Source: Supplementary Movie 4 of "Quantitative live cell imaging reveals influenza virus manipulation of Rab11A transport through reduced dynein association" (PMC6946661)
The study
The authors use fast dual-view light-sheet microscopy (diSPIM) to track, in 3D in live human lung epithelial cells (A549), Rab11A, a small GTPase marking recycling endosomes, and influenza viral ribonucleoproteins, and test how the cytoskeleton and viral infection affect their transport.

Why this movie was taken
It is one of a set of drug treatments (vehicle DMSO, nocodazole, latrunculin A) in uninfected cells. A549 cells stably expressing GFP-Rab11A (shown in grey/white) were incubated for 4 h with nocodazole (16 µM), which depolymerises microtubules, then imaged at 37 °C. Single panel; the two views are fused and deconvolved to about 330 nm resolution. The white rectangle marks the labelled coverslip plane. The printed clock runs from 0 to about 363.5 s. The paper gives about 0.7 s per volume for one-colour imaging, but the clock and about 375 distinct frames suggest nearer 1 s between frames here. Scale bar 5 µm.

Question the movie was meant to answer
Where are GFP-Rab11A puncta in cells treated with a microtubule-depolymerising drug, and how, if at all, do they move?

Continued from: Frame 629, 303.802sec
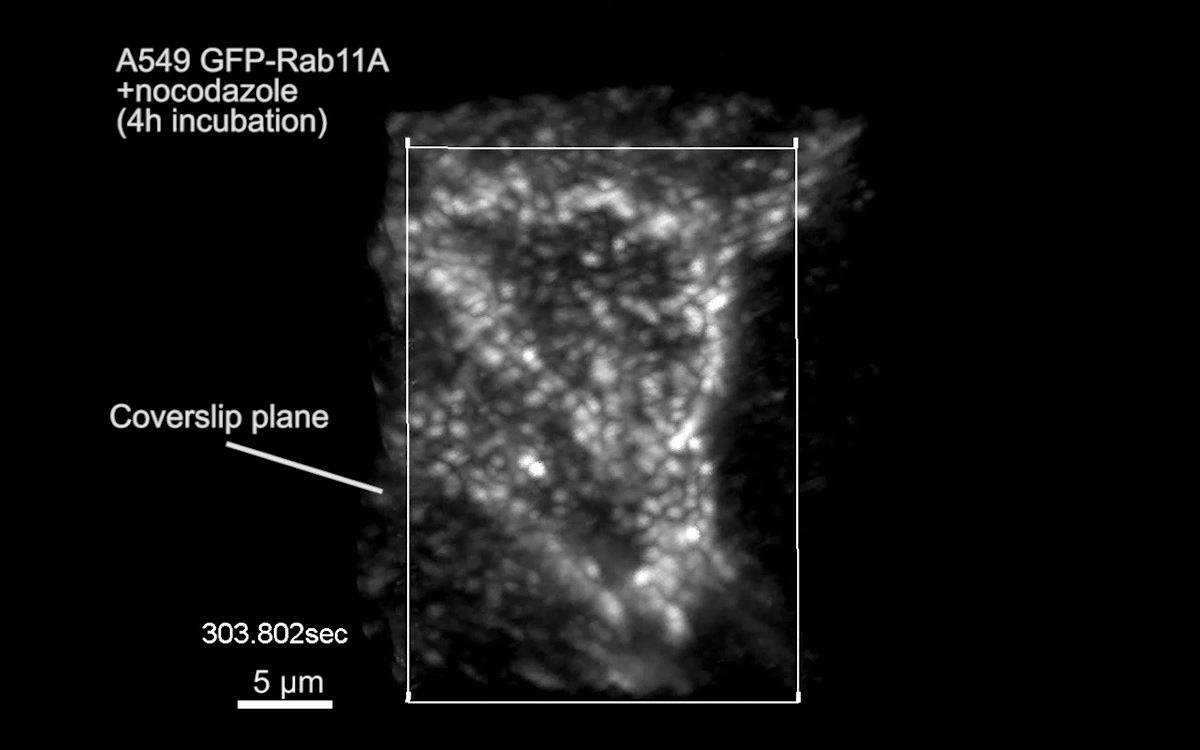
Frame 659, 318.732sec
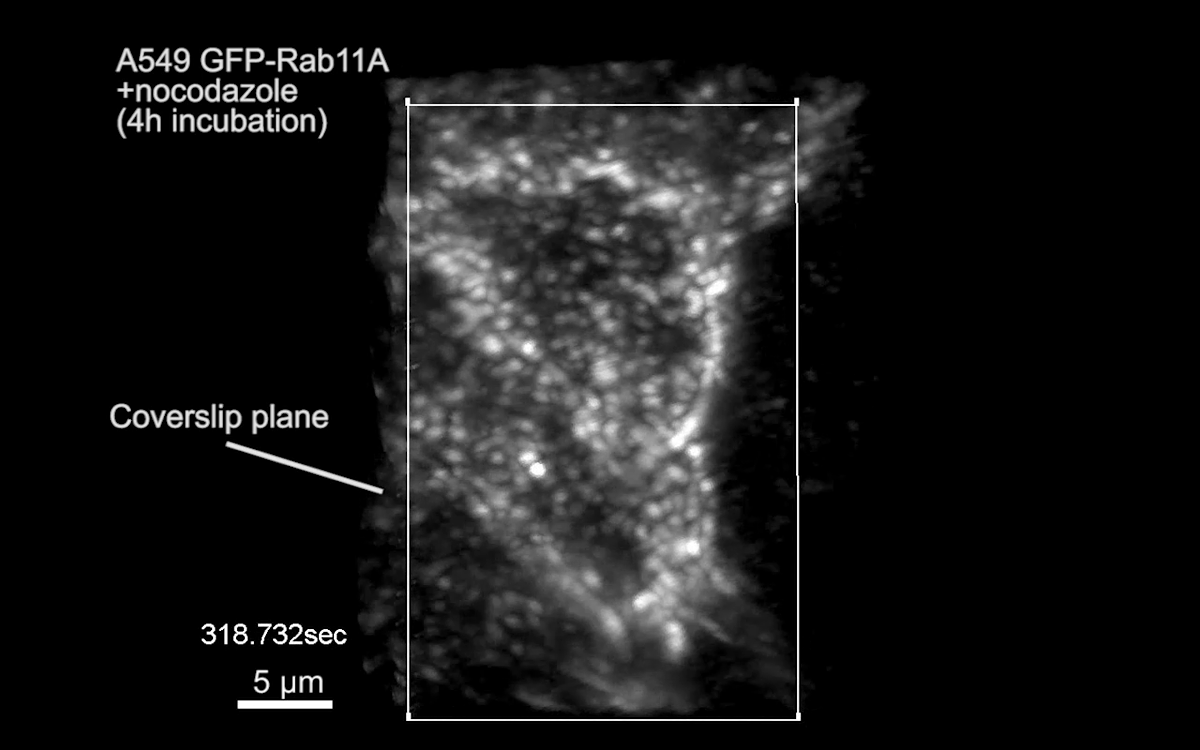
The recycling endosomes remain confined for another 15 s, with no sustained run. Along the free edge, the gap between the elongated cluster and the low bright punctum grows from about 5.1 to 5.6 µm, matching the roughly 11% the tilt predicts, and neither shifts sideways by more than about 0.15 µm. The isolated pair separates a little further as the view rises, again fitting two still endosomes at different heights.

Changes are local, within the dim region. The two puncta beside the far rim persist as a pair, so the recent brightening was not a passing flicker, but the one that brightened is now somewhat dimmer. It may have left its best overlap with neighbours, or a loose cluster may have loosened. The rod-like Rab11A signal looks more beaded, which leaves a row of vesicles as likely as a tubule, yet it keeps its place and orientation, moving as a structure fixed about 1.3 µm above the coverslip should. Its low position puts it beneath the probable nucleus, where basal actin or the tight gap could hold it. Short-range rearrangement like this needs no microtubules, but I can't separate it from changing overlap.

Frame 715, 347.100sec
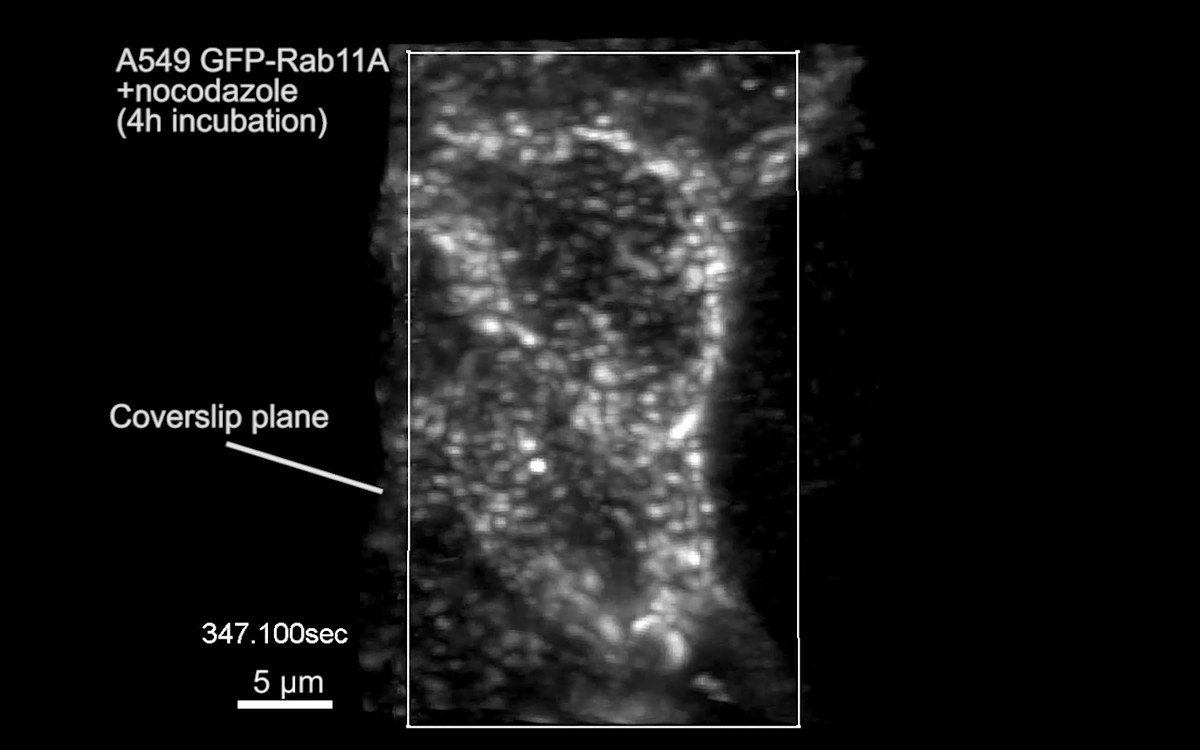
The recycling endosomes remain confined for another 28 s, with no sustained directed run. The isolated pair and the bright free-edge puncta shift sideways by only about 0.1 µm, and the pair's gap opens smoothly from about 0.85 to 1.25 µm. That exceeds the roughly 10% expected from tilt alone, again fitting two still endosomes at different heights.

From this higher view, endosomes line the border of the dim area, with dimmer, sparser puncta inside. That fits cytoplasm wrapped around a nucleus. The rod-like Rab11A signal near the free edge keeps its place and orientation, so it has now been stable for about a minute. A tubule or aligned vesicles both remain possible.

At the lower tip, two clusters come to form an arc around a dim centre. They draw together gradually with the tilt, so changing overlap is likelier than fusion, though slow local rearrangement is possible. Crowding and actin tethering remain unresolved.

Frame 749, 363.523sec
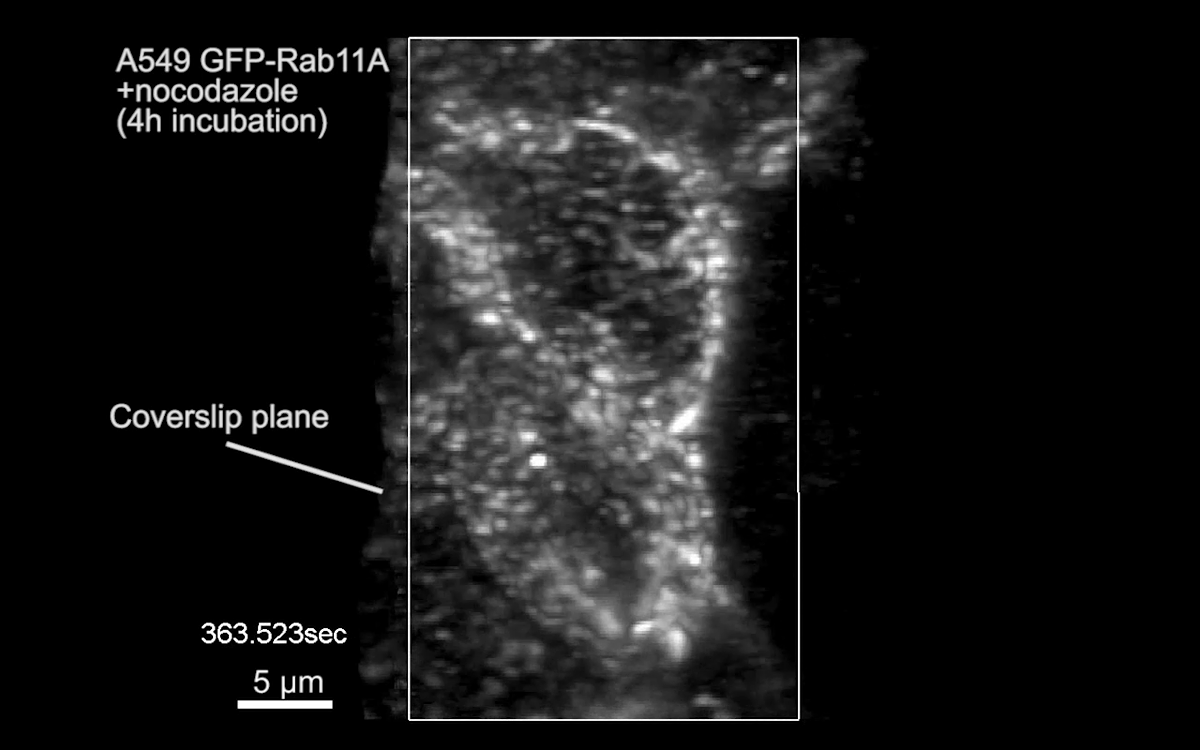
The recycling endosomes end the movie as confined as before, with no sustained directed run in these 16 s. The view is now almost face-on, so foreshortening hides little movement in the plane of the cell. The elongated cluster and low bright puncta on the free edge shift sideways by about 0.1 µm or less, and the isolated pair keeps its arrangement.

Fine structure still changes. Near the free edge, the rod-like Rab11A signal gradually becomes a bent strand reaching toward the edge cluster. A strand of similar shape lay within a few tenths of a micrometre of this place and height at the start, so it may be one long-lived structure; a tubule, aligned vesicles or overlap could each explain it. At the lower tip, the two clusters still bound a dim gap, and their spacing has stopped changing as the tilt slows. Many dashes over the probable nucleus share one direction, suggesting imaging blur rather than tubules.

Overall, after nocodazole Rab11A endosomes are dispersed through the cytoplasm, brightest around the cell's lower border, and at most rearrange locally, as expected without microtubule tracks. Whether crowding or actin holds them remains unresolved here.

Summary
In these A549 cells, recycling endosomes carrying GFP-Rab11A stay dispersed and largely confined after 4 h in nocodazole. In untreated cells, kinesin and dynein normally carry such endosomes along microtubules. Here, many separate puncta and clusters crowd around dim, probably nuclear regions, along the free edge and in a lower cell (0 s).

As the view tilts to nearly side-on (about 178-225 s), endosomes fill most of the cell height. The brighter ones lie in the lowest few micrometres, though overlapping cells contribute, and finer, dimmer puncta reach about 9 µm over the upper cell and 11 µm over the nearer, lower one. Tilting back reverses the apparent approaches and mergers. The free-edge punctum that seemed to creep stays about 6 µm above the coverslip throughout, so those changes reflected height rather than fusion or travel.

By 363.5 s the view nearly matches the start, and the edge cluster and isolated bright punctum have returned to almost the same places; the lower-tip clusters have partly changed shape. Finer puncta in the dim region have rearranged. One of them brightens gradually near 300 s without leaving its place.

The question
The puncta are scattered through the cytoplasm and over most of its height, with no single perinuclear cluster, and favour the lower, outer part of the cell: half of those that can be followed at oblique angles lie within about 2.6 µm of the coverslip. I saw no sustained micrometre-scale run; about 0.5% of the endosomes followed shift sideways by more than 0.5 µm in 6 s. The near-matching views at 0 and 363.5 s show the confinement best, and the oblique and side views (about 133-225 s) show the height.

The paper's vehicle movie, taken in different cells, gives the contrast. There Rab11A is brightest on the upper surface over the cell centre, about 3% of followed puncta shift that far, and almost nothing of the starting pattern is left at the end. Here much of it survives. So the basal, peripheral placement and the lost movement go with nocodazole, and A549 cells fixed after nocodazole also lose their perinuclear Rab11A (PMC5599730). Tilt and crowding still hide short jiggles and dim, fast vesicles, and the movie cannot separate actin tethering from crowding.

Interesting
First, bright clusters keep their places for six minutes while fine puncta in the dim region rearrange. These may be two populations: large or tethered compartments and small, diffusing vesicles. Myosin Vb is known to tether peripheral endosomes (PMC2533098). Confidence is moderate, because small angle differences alter fine patterns. Fixed-view 3D tracking in nocodazole, with and without latrunculin A or myosin V inhibition, would test it.

Second, bright endosomes concentrate low in the cell, while the dome carries finer ones, the reverse of the vehicle cells. Without tracks they may not be carried up, cytoplasm may simply be thicker around the nucleus, or basal actin may hold larger compartments. Confidence in the low position is moderate to high, and in any cause low. Membrane, nuclear and actin markers, with Rab11A density per cytoplasmic volume, would separate these.

Third, curved Rab11A strands up to about 3 µm long appear on the far rim at the start and end. A rod or bent strand near the free edge lies about 1.3 µm above the coverslip in the same place early and late. They could be recycling tubules surviving without microtubules, or aligned vesicles. Confidence is moderate that the structure is stable and low that it is a tubule, given dual-view blur. Super-resolution or correlative electron microscopy, with a cargo such as transferrin, would decide.

